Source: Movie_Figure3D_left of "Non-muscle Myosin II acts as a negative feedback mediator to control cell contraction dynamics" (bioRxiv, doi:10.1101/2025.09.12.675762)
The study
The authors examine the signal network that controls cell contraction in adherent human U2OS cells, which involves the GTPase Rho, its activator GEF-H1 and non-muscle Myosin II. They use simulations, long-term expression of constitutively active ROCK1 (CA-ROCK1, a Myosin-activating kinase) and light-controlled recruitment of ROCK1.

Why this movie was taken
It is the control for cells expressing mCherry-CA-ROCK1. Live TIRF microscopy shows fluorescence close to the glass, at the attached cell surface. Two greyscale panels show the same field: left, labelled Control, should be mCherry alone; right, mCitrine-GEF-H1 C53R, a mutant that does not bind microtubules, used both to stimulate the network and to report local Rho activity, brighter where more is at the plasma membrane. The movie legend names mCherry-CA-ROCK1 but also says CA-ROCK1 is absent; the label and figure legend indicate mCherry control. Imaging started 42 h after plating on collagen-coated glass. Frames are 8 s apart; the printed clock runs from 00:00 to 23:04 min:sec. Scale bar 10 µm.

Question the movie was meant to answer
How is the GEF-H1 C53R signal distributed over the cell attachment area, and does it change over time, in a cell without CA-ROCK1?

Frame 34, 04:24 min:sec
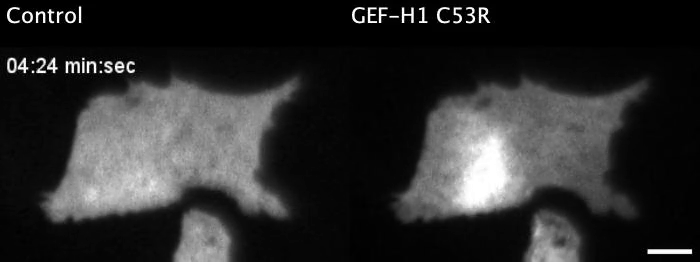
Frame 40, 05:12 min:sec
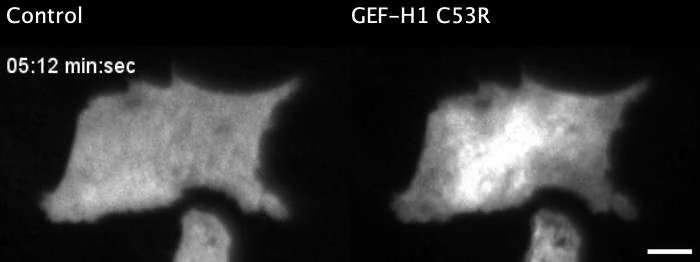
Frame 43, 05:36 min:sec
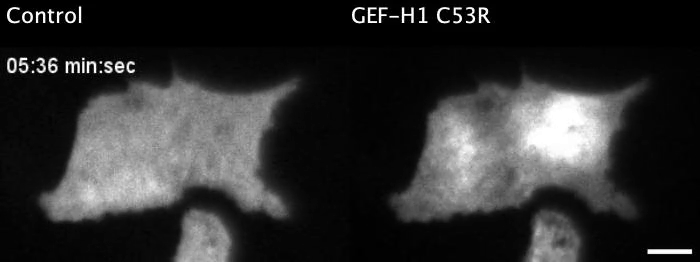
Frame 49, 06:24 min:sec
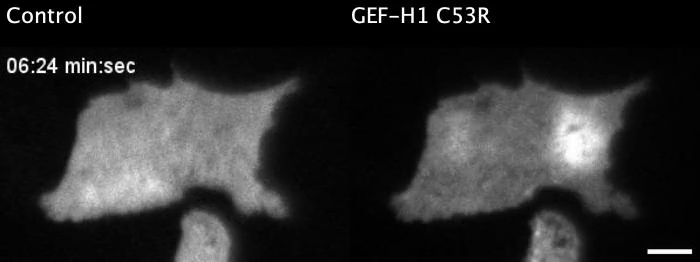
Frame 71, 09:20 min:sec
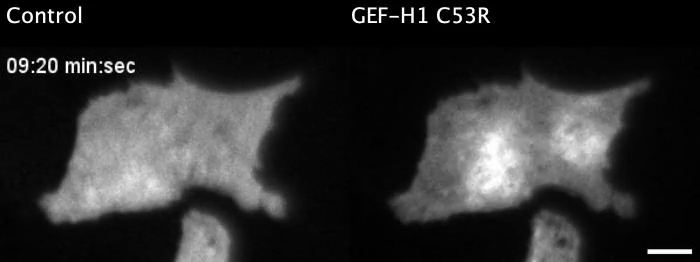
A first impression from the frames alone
The centre-left seems to pass on or block right-end pulses depending on how long it has rested. Peak times read from the movie are right end at about 160, 345, 510, 710, 870, 1090 and 1352 s, and centre-left at about 30, 290, 585, 935 and 1165 s, rising again at 1384 s. Right-end pulses about 55, 125 and 130 s after the last centre-left peak are not followed by a centre-left peak within 75 s. Pulses about 155, 185, 220 and 285 s after it are followed by centre-left activity, peaking 65-75 s later in the three completed cases. This clean split suggests a refractory limit near 130-155 s for centre-left membrane, like rate-dependent conduction block in excitable tissue. It would explain the two local rhythms as a fast source driving a slower follower, rather than two unrelated clocks. At least two of the four successes (near 9:20 and 22:32) may be separate ignitions rather than conduction, so the rule may concern excitability rather than travel. One cell and seven pulses only. Myosin as the carrier of the block is a guess.

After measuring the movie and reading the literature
Contraction-signal pulses sometimes cross a cell, sometimes stall
In one human cell, contraction-signal pulses starting at one end swept right across in two of six cases and stalled in three, but the seemingly clean rule linking this to how long the other side had rested follows mostly from how it was counted.

Tests that could settle the claim could not be run: there are no unclipped data from many control cells, no controlled stimulation, and no myosin channel in this cell. Seen here is which pulses cross; why is untested.

The cell has two zones where GEF-H1 C53R, and by inference active Rho, repeatedly gathers at the membrane: the right end and lower centre-left. The first reader's peak times hold to about 10 s. Of seven right-end pulses, three at 56-128 s after the last centre-left peak have no prompt follower and four at 168-296 s do, the last cut off by the file's end. The mCherry panel changes little, so this is not focus. Display clipping is heavy.

The split does not establish a refractory limit. Success meant a centre-left peak within 75 s, and centre-left pulses are 232-344 s apart, so success must come beyond about 155 s of rest whether or not the zones interact. Shuffled intervals give a clean split in 74% of scorable runs, and sliding one train gives 70-80%. Against this reading, four or more prompt followers are uncommon by chance (4-9%, depending on null and window), so some coupling is likely. It is evident mainly after 776 s, so drift could also explain it.

Of six right-led pulses, two (880 and 1096 s) cross as a continuous front, one (1352 s) is mixed and three stall. At 288 s centre-left leads and the wave runs to the right, against a fixed source and follower. In the centre, the 512 s pulse stalled after 160-184 s of local rest, while the 1096 s pulse crossed after about 128-152 s. Yet the centre-left wave at 584 s stops at a right zone that had peaked 72 s before, and the 288 s wave enters it after 136 s, as ordinary refractoriness predicts.

Movie_Figure1 is the one testable control among five movies opened. It stalls after at least 272 s and after 384 s, and passes after 464 s. Myosin had fallen to 10-6% and 1-2% of its last peak at the stalls. This does not fit the 130-155 s limit, though a longer limit there is possible, and the second stalled pulse was weak.

Fig 3D plots this cell along a line that misses the right end; no conduction analysis was found. The same lab reported waves that annihilate or merge. Graessl 2017 could not be read.

Conclusion: real pulses and two real right-to-left crossings in one cell, an ordinary case of excitable Rho dynamics. The threshold rule is not supported, and recovery gating is not excluded.

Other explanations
These overlap, so the percentages need not sum to 100; all are judgements.
A. Recovery gating at CL, limit near 130-170 s (about 15-20%). For: 3 of 3 short rests fail, 4 of 4 long rests succeed; the leftward and rightward cases at the right zone fit; an excitable network with delayed myosin (Fig 1C). Against: split expected by counting; centre order reversed; Movie_Figure1 stalls after at least 272 s and 384 s, with myosin residue of 10% falling to 6% on the left at 232-272 s, and 1% (right) and 2% (middle) at 1120 s. A cell-specific limit, or a slow inhibitor other than myosin, escapes this.
B. Drift in coupling with time (about 30%, can coexist). For: both continuous right-to-left fronts come after 800 s; lag-64 s correlation 0.08 in the first part and 0.70 after 776 s. Against: the 0 s band already joins both zones and the 288 s wave crossed the other way.
C. Source strength (about 15-20%). For: the strongest right-led pulse, 880 s, passes; in Movie_Figure1 the 1120 s pulse that stalls is about half as strong as the 688 s pulse that passes (40 against 75). Against: smoothed peaks 198, 204, 208 stall while 211 and 197 pass or partly pass, a difference too small to trust with clipping.
D. Focus, bleaching or splice artefact (<3%): checks.

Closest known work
Nearest opened: PMC7710677 (Kamps 2020, keyword reading): same lab and network. Same: pulses that become propagating waves as GEF-H1 rises, waves that annihilate or merge and change direction, myosin as slow local inhibitor. Differs: no rest-time rule for conduction in the passages read. Left as new: only the event-by-event list of passes and stalls between two zones in one control cell; no new rule.
PMC11966648 (opened by keyword): Rho-GEF-H1-myosin model with travelling fronts; no rest-dependent block found.
PMC11378911 (opened by keyword): Rho pulses and waves at retracting edges with delayed NM2 inhibition.
PMC11184134 and PMC9206115 (search results only, not opened): general refractory states; Rho waves chased by an F-actin-dependent inhibitor.
PMC5716289 (Graessl 2017): tried, not in the open collection, so a refractory analysis there cannot be excluded.

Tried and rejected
Peak-based rule: reproduced, then shown near-inevitable from the counting. Local rest along the path: order reversed for one pair of pulses; the printout was cut during threshold 150 and threshold 165 was not seen, and a rest measured to a stalled front uses a fixed time (520 s for that pulse). Source amplitude: no clear ordering, clipped. Residual myosin as block in Movie_Figure1: little left at two stalls; a small left bump (7.6 against 75) and a middle response (11 against 73) show the stalls are partial spread, not absence of any response. Artefact: rejected. Movies 5A-B, 3D_middle, 3A_left and 3H traced, no matching test; two of the 3H traces were the printed clock and were discarded. The nulls draw on 4 CL and 6 right intervals (one CL peak time assumed), so percentages are rough. Cannot be run here: many cells, unclipped data, controlled stimulation, myosin in this cell.

